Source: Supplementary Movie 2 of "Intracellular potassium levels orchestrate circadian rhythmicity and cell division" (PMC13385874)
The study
The authors alter intracellular potassium in a marine alga and in mouse fibroblasts, and test what this does to clock gene rhythms, to cell proliferation and to the relation between the two.

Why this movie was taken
It is one of three single-cell imaging movies (control, 4-AP, CsCl). It shows NIH 3T3 mouse fibroblasts, not circadian-synchronised, in 2 mM 4-aminopyridine (4-AP), a voltage-dependent potassium channel inhibitor. The cells carry the FUCCI-2A cell cycle reporter: a Cdt1 fragment (mKO2) accumulates in G1 and a Geminin fragment (far-red, E2-Crimson channel) in S/G2/M, seen in nuclei. The colour key is not stated; yellow-orange is probably Cdt1 and blue probably Geminin. The line also carries Rev-Erbα-Venus; whether it is displayed is not stated. Cells were plated at about 7% confluency and kept about 36 h with the drug before recording at 37 °C. Single panel, 10x objective, one image every 18 min, printed clock 0 to 135 h. No scale bar.

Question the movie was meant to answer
How do individual nuclei progress through the cell cycle, and how does cell number develop over several days, in the presence of 4-AP?

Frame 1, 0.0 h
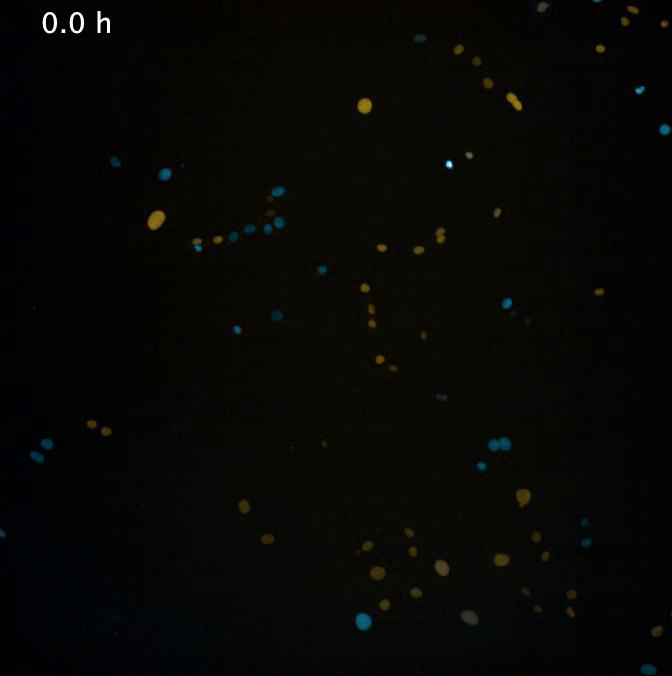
These NIH 3T3 fibroblasts are sparse and proliferating without synchrony, each nucleus reporting its own cell cycle position through two alternately degraded proteins. SCF-Skp2 removes the Cdt1 fragment as S phase begins, so it marks G1. APC/C removes the Geminin fragment from late mitosis through G1, so it marks S/G2/M. Both can overlap near the G1/S transition, and newborn G1 cells can be nearly dark, so visible nuclei may undercount the cells.

4-AP blocks voltage-dependent potassium channels, which should alter membrane potential and potassium balance. In other cell types, such block often slows passage from G1 into S. The movie asks whether these cells still cycle and multiply.

After about 36 h in drug, nuclei of both classes coexist. Assuming the probable marker assignment, Cdt1-positive nuclei outnumber Geminin-positive ones by roughly two to one, so many cells are in G1, but one frame cannot separate a long G1 from arrest. Neighbouring nuclei often share a phase, probably as recent sisters. A few carry mixed signal, perhaps at G1/S, though Rev-Erbα-Venus could contribute if displayed. Several nuclei, in either phase, are much larger than the rest, possibly polyploid; whether 4-AP caused this cannot be judged here.

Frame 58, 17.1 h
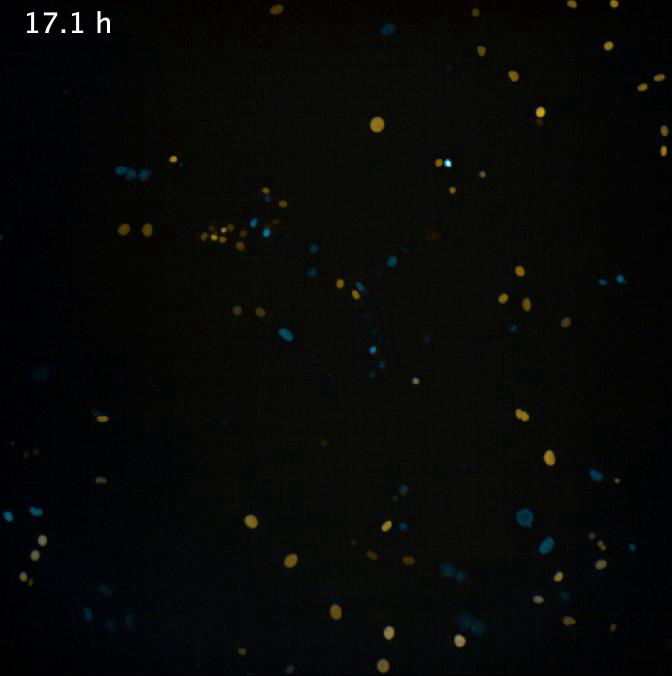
The 4-AP-treated cells are cycling, and individual nuclei complete the sequence G1, S/G2/M, division, G1, which supports the probable marker assignment. One large G1 nucleus on the left lost Cdt1 signal and turned Geminin-positive by about 8 h, then gave two Cdt1-positive daughters between 11 and 14 h, so its S/G2/M lasted roughly 6 to 11 h. Several large nuclei below centre also divided; some daughters still carry faint Geminin, probably not yet fully degraded by APC/C. Large nuclei are therefore not necessarily arrested.

One adjacent Geminin-positive pair became a single large, round signal by 5.7 h, then two Cdt1-positive nuclei, one later bilobed. This was probably a binucleate cell sharing one mitosis, which could produce polyploid daughters, so not all neighbouring pairs are separate sisters.

G1 length varies: one large lower-right nucleus entered S only around 14 to 17 h, while another near the top stayed Cdt1-positive throughout, in long G1 or arrest. Net growth looks modest so far; without the control, a 4-AP effect cannot be assigned.

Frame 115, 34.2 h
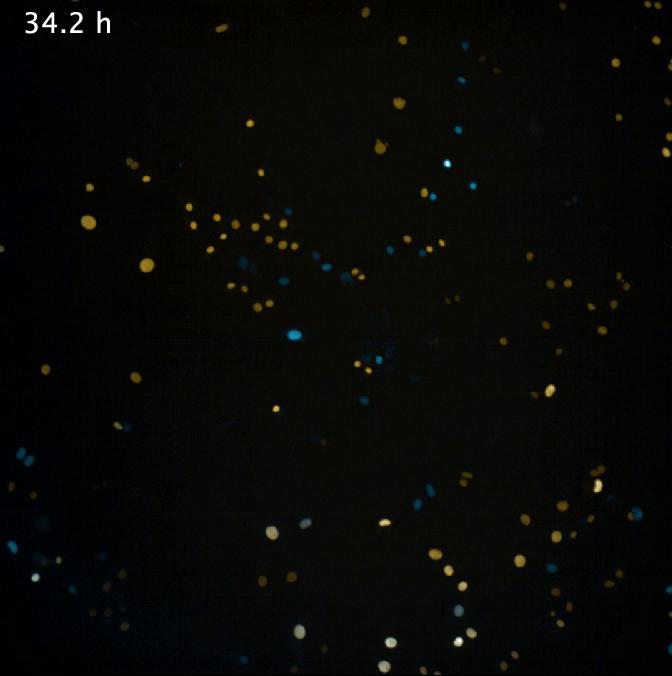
The population keeps multiplying in 4-AP, but its nuclei move through the cycle at very different speeds, and some cells die. The large top nucleus proves to have been in long G1: it exchanged Cdt1 for Geminin between about 19 and 21 h and gave two large Cdt1-positive daughters by 28 h. Right of centre, Cdt1-positive neighbours entered S by about 26 h, and small groups of faint Cdt1-positive nuclei, probably newborn, replaced them by 31 h.

Delays occur in both phases. The two daughters born on the left are still Cdt1-positive about 20 h later and have enlarged, so nuclear growth continues without S entry. Both nuclei from the binucleate mitosis also remain in G1, one still bilobed. The large lower-right Geminin nucleus divided only at about 30 h, while another left of centre has held Geminin for at least 17 h.

A bright Cdt1-positive nucleus near the upper right broke into blebs at 20 h and faded by 25 h, as in apoptosis, and bright lower-left nuclei were lost within about 18 min near 33.6 h. Several bright lower nuclei look mixed, but very bright Cdt1 signal also registers in the Geminin display, so slow Cdt1 clearance is not shown.

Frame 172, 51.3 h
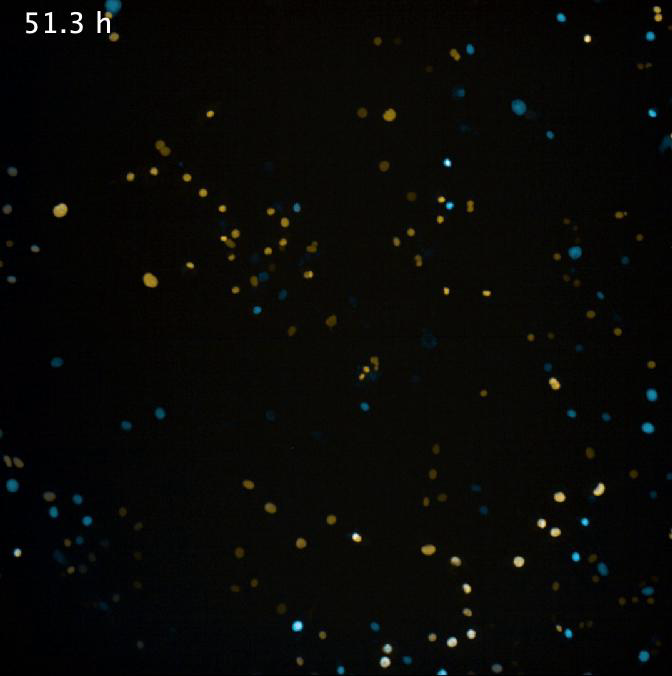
The cells keep dividing in 4-AP, and several delayed nuclei proved slow rather than blocked, though some mitoses are abnormal. The Geminin-positive nucleus left of centre lost nuclear confinement at 41.4 h, rounded by 42.3 h and separated only at about 44 to 45 h, leaving two lobed Cdt1-positive daughters by 49 h. Its S/G2/M lasted over 25 h, and the slow mitosis and lobing suggest poor chromosome segregation. At centre, another Geminin signal broadened at 35.7 h and faded as one mass; a single dim Cdt1-positive nucleus followed and was broken into curved lobes by about 42 h, probably a failed division.

Below centre, three nuclei cleared Cdt1 and became Geminin-positive by about 40 h. Two neighbours among them divided near 48 to 49 h, while the largest still holds Geminin.

Sisters also diverge. Of the two large top daughters, one entered S by about 39 h and gave two faint Cdt1-positive nuclei by 49 h, while the other stayed in G1. The large left pair has been Cdt1-positive for nearly 40 h. Left of centre, small bright Cdt1-positive nuclei vanished within about 18 min at 34.8 h and twice near 46 h, probably by death. Many right-hand nuclei entered S, so growth probably depends on a cycling fraction.

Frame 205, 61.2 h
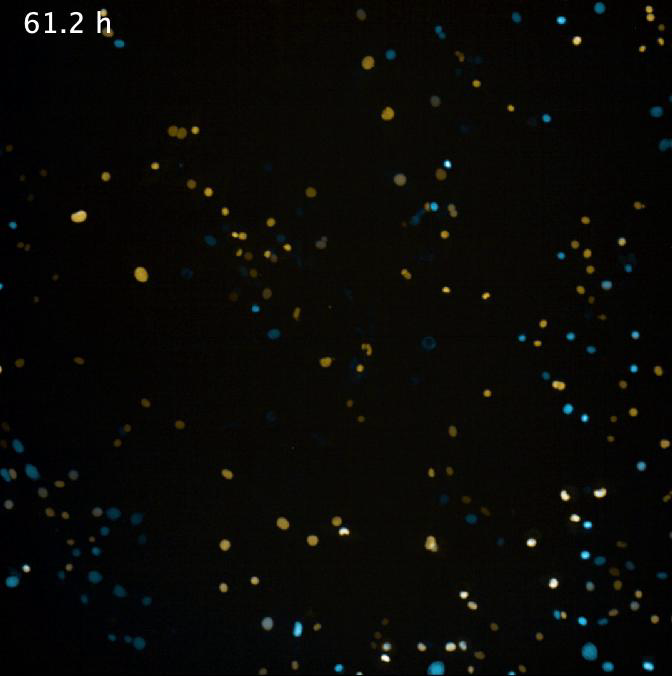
The population keeps expanding in 4-AP through cells that cycle at a reasonable pace, while other nuclei stay stalled beside them. At mid-left, two Geminin-positive nuclei lost their signal by about 55 h; Cdt1-positive nuclei appeared there from about 56 h, four by now, consistent with two divisions followed by a dark early G1. At lower left, many nuclei have become Geminin-positive, so a neighbourhood is entering S roughly together, probably from shared ancestry. One right-hand nucleus passed from Cdt1 through mixed signal to Geminin between about 54 and 61 h, showing that Cdt1 clearance can finish within hours in drug.

The lower-right group stands out: five very bright Cdt1-positive nuclei neither enter S nor divide, and have become smaller and more indented. One of them, and the bilobed nucleus above the group, came from the binucleate mitosis at about 6 h, so both have spent about 55 h in G1, perhaps because extra or missegregated chromosomes hold them there. Their apparent Geminin accompanies very bright Cdt1 and does not show failed clearance. Left of centre, small bright Cdt1-positive nuclei were lost abruptly at 54.6, 57.6 and about 60 h, probably by death. The large left pair is still Cdt1-positive after nearly 50 h, strengthening the case for arrest.

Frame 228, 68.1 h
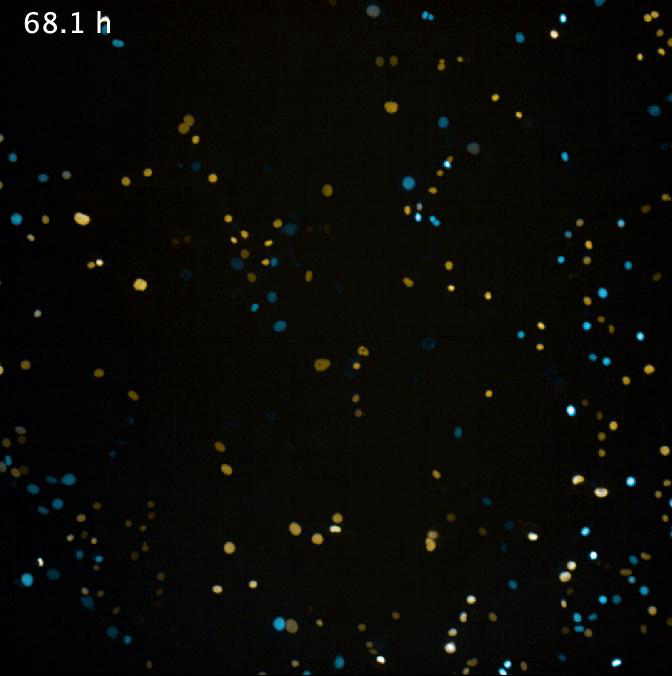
The cycling fraction is completing both transitions within hours in 4-AP. At centre-right, one Geminin-positive nucleus enlarged by 62.4 h, split into two faint signals by 63.6 h, and gave dim Cdt1-positive daughters by about 65 h, as expected when APC/C clears Geminin at mitotic exit and Cdt1 reaccumulates. Lower down, another nucleus switched from Cdt1 through weak mixed signal to Geminin by about 65 h. The lower-left S-phase neighbourhood now contains many small, dim Cdt1-positive nuclei among fewer Geminin-positive ones, consistent with a loosely shared burst of division.

In one large pair near the bottom, the left nucleus finished G1/S, while the right ran backwards. Geminin-positive since about 40 h, it never broadened or split; from about 63 h its Geminin fell gradually as Cdt1 rose, and it is now mixed, single and large. This fits a skipped mitosis, with APC/C-Cdh1 probably switched on in G2, as in DNA-damaged G2 cells elsewhere, which become tetraploid G1 cells (PMC12316910).

The bilobed nucleus from the binucleate mitosis lost its Cdt1 within about 18 min at 63.6 h, leaving only a faint trace, so that cell probably lysed or detached. The bright lower-right nuclei have shifted position without dividing. The large left pair remains Cdt1-positive after roughly 55 h.

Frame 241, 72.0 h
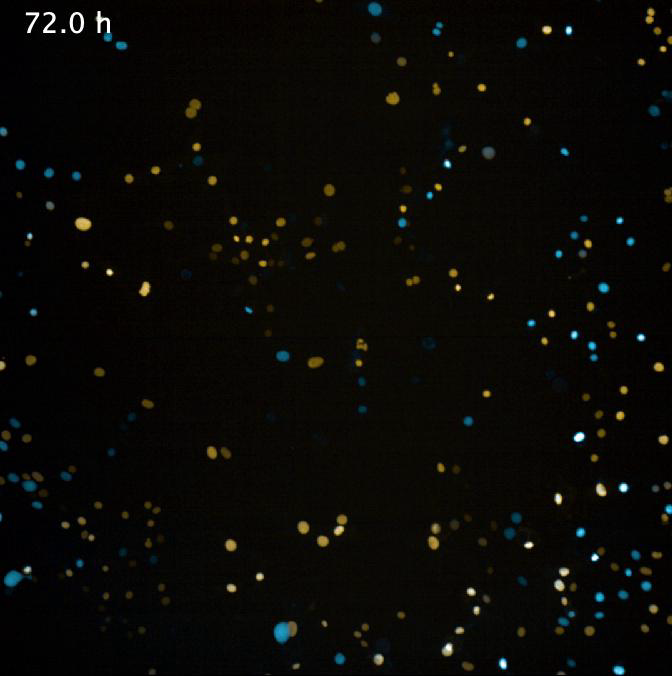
The fibroblasts pass through a burst of mitoses in 4-AP, and the G1/S switch is also working promptly in the cycling fraction. Near top centre, one Geminin signal broadened at about 71.1 h and became two faint signals by 72.0 h, consistent with Geminin spreading after nuclear envelope breakdown, then APC/C destroying it in both daughters. A large nucleus below it broadened by 69.3 h, spread irregularly by 70.5 h and is now a dim Cdt1-positive pair. In the left-centre colony, most Geminin-positive nuclei have given way to dim Cdt1-positive ones, often paired.

At centre, two neighbours, probably sisters, both exchanged Cdt1 for Geminin between about 69 and 71 h. Near the bottom, the left nucleus of the large pair has just broadened, probably entering mitosis, while its partner has finished swapping Geminin for Cdt1 and stays single, so they are probably separate cells and the partner probably skipped mitosis.

The very bright lower-right Cdt1-positive nuclei neither enter S nor divide. One smaller Cdt1-positive nucleus there filled its elongated cell with signal at 71.1 h and was compact again within about half an hour, as expected of a nuclear envelope rupture that reseals. The large left pair remains Cdt1-positive nearly 60 h after birth, the lower one increasingly lobed.

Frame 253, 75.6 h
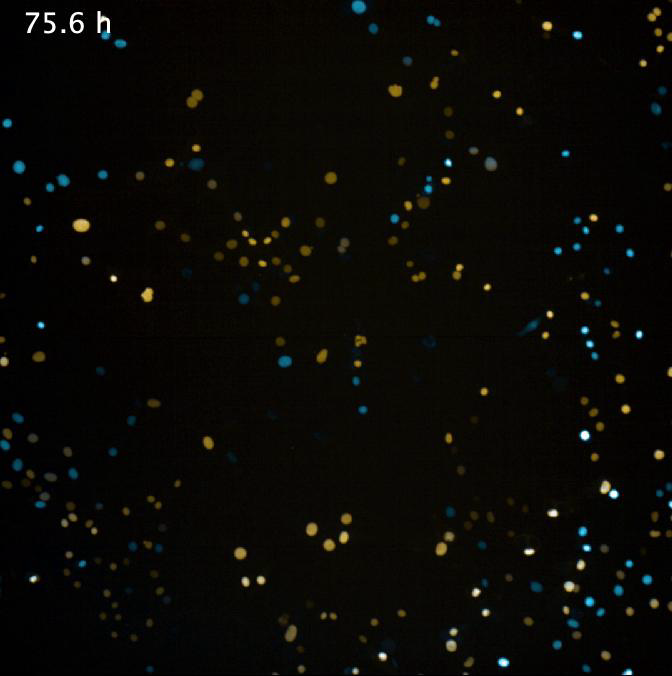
The cycling fraction keeps running both switches in 4-AP, and the bottom pair behaves as two separate cells. The left nucleus lost Geminin by about 73.5 h after a ragged mitosis, and dim Cdt1-positive nuclei, probably its daughters, now lie nearby, while its partner persists as a single, large Cdt1-positive nucleus after its skipped mitosis. At lower right, two adjacent Geminin-positive nuclei vanished by 72.6 h and about four dim Cdt1-positive nuclei emerged there by 75 h, fitting two divisions and a dark early G1. On the right, a large nucleus broadened, then left two weak Geminin signals. Near these newborn cells, three dim nuclei moved through mixed signal to Geminin within about 2 to 3 h, so Cdt1 clearance is prompt there.

One right-hand cell is unusual: Geminin has filled a spindle-shaped body since about 74 h. Mitotic fibroblasts usually round up, so lost nuclear confinement, perhaps through damage, is likely.

The very bright lower-right nuclei and the large left pair remain in G1.

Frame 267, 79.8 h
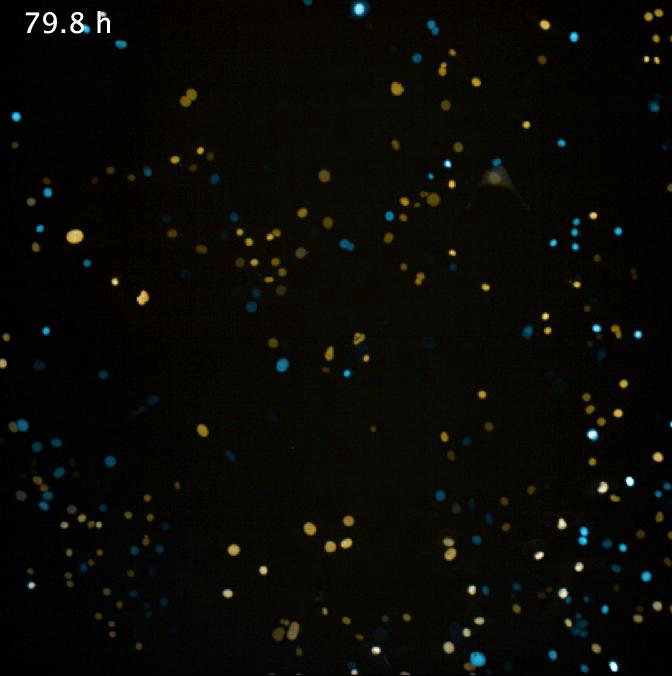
The cycling cells divide and re-enter S phase in quick succession in 4-AP, but not every mitosis succeeds. On the right, two nearby Geminin-positive cells entered mitosis about 1 h apart. The first broadened by 75.9 h, split by about 76.8 h and left dim Cdt1-positive nuclei by 79 h. The second broke into unequal bodies from 77.1 h and shrank to a faint Geminin remnant with no Cdt1-positive daughters, so it probably failed or died in mitosis. Two more near the lower-right edge broadened and lost Geminin normally. At upper left, several Geminin-positive nuclei have been replaced by dim Cdt1-positive ones. A mixed pair at centre became Geminin-positive together, probably sisters crossing G1/S.

The spindle-shaped Geminin cell on the right shortened after about 78.3 h without dividing. Its nucleus has failed to confine Geminin for about 6 h, far longer than the mitoses here, so damage is likelier than rounding.

Right of top centre, a large mixed nucleus has leaked signal since about 77 h, filling a spread cell with long processes. Without rounding, nuclear envelope rupture is a reasonable guess, though impaired import or Venus could contribute.

The large left pair remains Cdt1-positive.

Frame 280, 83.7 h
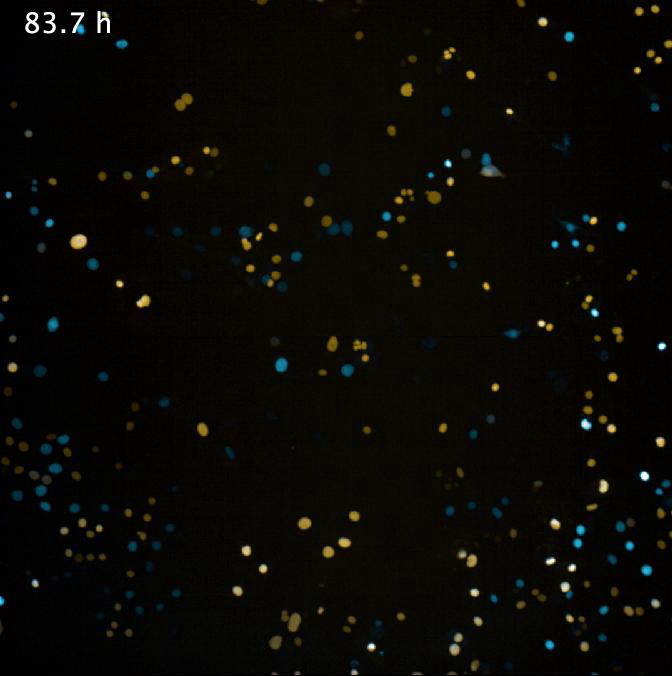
The cycling fraction is passing both cell cycle switches in 4-AP. A large Geminin-positive cell at the top edge entered mitosis: its signal broadened by 80.4 h and had nearly gone by 82.5 h. Two at the lower edge did likewise. In the lower right, another Geminin signal broadened at 81.0 h and faded, and dim Cdt1-positive nuclei appeared there by about 83 h, so Cdt1 reaccumulation took roughly 2 h. G1/S is also prompt: a large nucleus above centre passed from Cdt1 through mixed signal at 82.5 h to Geminin, as did several in the left-centre colony.

The leaky mixed cell has drawn in its long processes without rounding or dividing, which favours stress-induced retraction. A Geminin-positive neighbour touching it has just broadened, probably entering mitosis. The spindle-shaped Geminin cell on the right is still undivided about 10 h after losing nuclear confinement, and another Geminin-positive nucleus above it has begun to leak into its cell body by 83.7 h, so nuclear rupture recurs in this population.

The large left pair remains Cdt1-positive about 70 h after birth, and the very bright lower-right nuclei still have not advanced.

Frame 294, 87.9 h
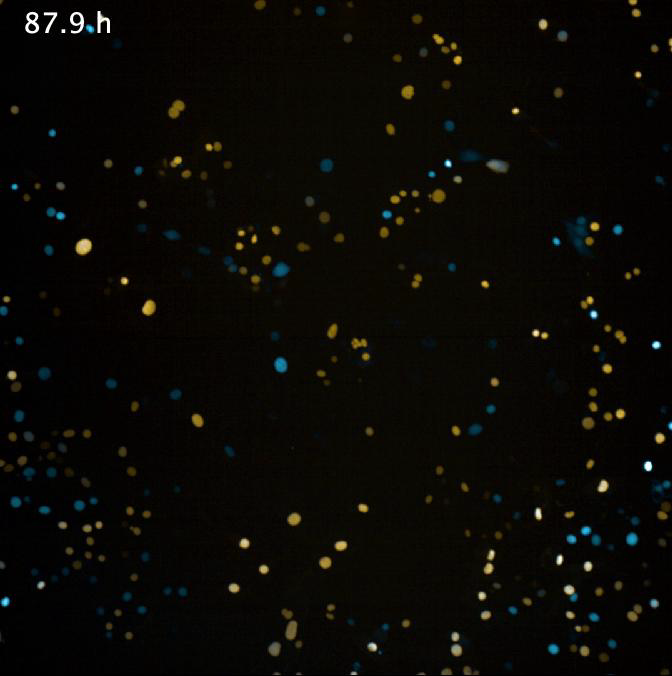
One fibroblast in the right-hand chain leaves G2 apparently without dividing. Its compact nucleus has held Geminin for about 25 h; it loses Geminin gradually from about 85 h, becomes mixed by 86.4 h and mainly Cdt1-positive by 87.9 h, still single and rather large. This repeats the skipped mitosis seen near the bottom: APC/C-Cdh1 probably switched on prematurely in G2, as in DNA-damaged cells elsewhere (PMC12316910), which would leave a tetraploid G1 nucleus. Failed mitosis in a brief unsampled interval is less likely but possible.

Nearby cells divide normally. At lower right, three Geminin signals broaden at about 85.2, 85.8 and 86.4 h and fade within roughly an hour, much faster than in the skipping cell. In the lower-left colony, more Geminin-positive nuclei have given way to dim Cdt1-positive ones.

The spindle-shaped Geminin cell right of centre becomes compact by 86.4 h, then loses most of its signal between 87.6 and 87.9 h, leaving a faint body and no daughters, so it probably died. A small lower-right Cdt1-positive nucleus leaks into its cell at 84.3 and again near 86 h, resealing each time. The large left pair stays Cdt1-positive after about 75 h, and most very bright lower-right nuclei persist undivided.

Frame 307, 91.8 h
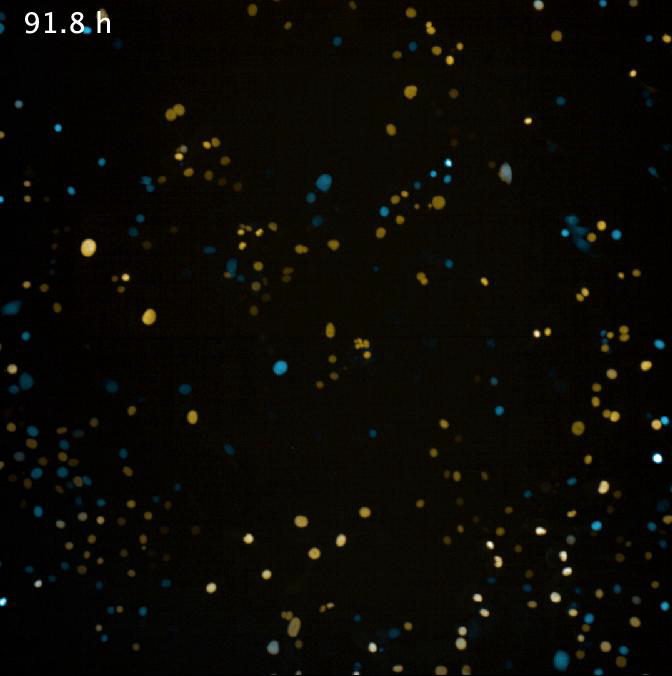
Most Geminin-positive fibroblasts that reach mitosis in 4-AP still complete it quickly. In the right-hand chain, one compact nucleus releases Geminin into a broad cell body by 90.0 h, then resolves into two weak signals by 91.2 h, a mitosis of about an hour. At lower right, another cell loses nuclear confinement at 88.5 h and its Geminin is gone by 89.1 h. The signal fills a branched outline, so incomplete rounding seems possible, and an irregular Geminin shape alone need not mean damage.

Nearby, a Geminin-positive nucleus instead dims over 2 to 3 h and becomes mixed by 91.8 h, without broadening or splitting. It is another candidate for G2 exit without mitosis. The chain skipper remains a single, large Cdt1-positive nucleus, which fits tetraploid G1.

At the bottom, a large Cdt1-positive nucleus becomes mixed and shifts toward Geminin, probably entering S. It is not the earlier skipper, which stays Cdt1-positive beside it, but a product of the neighbour that divided at about 73 h into nuclei of unequal size. The small lower-right Cdt1-positive nucleus ruptures and reseals again at about 90.9 h. The large left pair stays Cdt1-positive after nearly 80 h, and most very bright lower-right nuclei remain unchanged.

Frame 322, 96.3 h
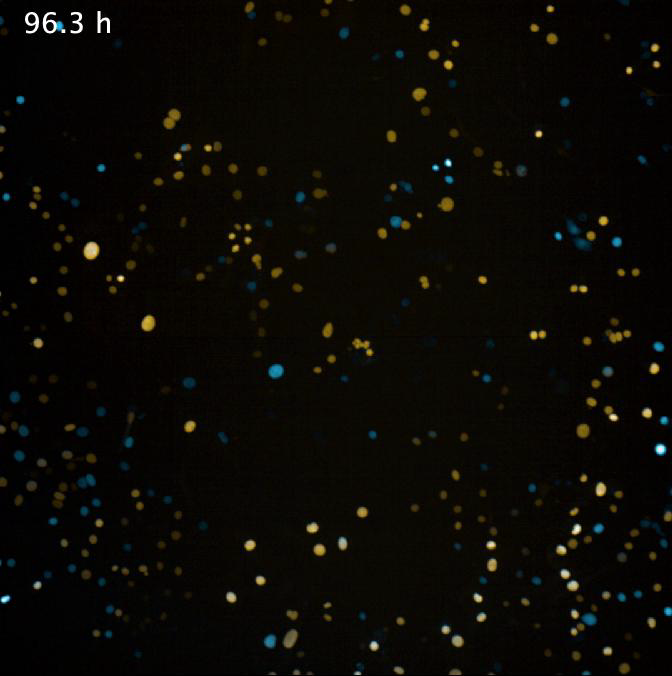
The cycling fraction still divides in 4-AP, large nuclei included. Above centre, the largest Geminin-positive nucleus, already rounded, spread its signal at 92.1 h and lost it by about 93 h; two Cdt1-positive nuclei of unequal size separate by 94.5 h, the larger carrying a small bud, so segregation was probably uneven. At centre-right, another broadened at about 92.4 h, split into weak signals by 93.3 h and gave way to dim Cdt1-positive nuclei about 1 to 2 h later, repeating the usual APC/C-driven exchange.

Among the bright lower-right nuclei, the one that was losing Geminin became Cdt1-positive by about 94 h while remaining single, which supports G2 exit without mitosis. In the chain above, a mixed nucleus moved the opposite way, to Geminin; this is ordinary G1/S, because the chain skipper stays Cdt1-positive nearby.

The large bottom nucleus has finished its shift to Geminin, supporting S entry. The leaky cell contracted into a spiky body at 92.7 h and is now a dim, mottled remnant, probably a dead cell; the small Cdt1-positive bodies beside it are probably daughters of neighbours that divided a few hours earlier. The large left pair stays Cdt1-positive after over 80 h.

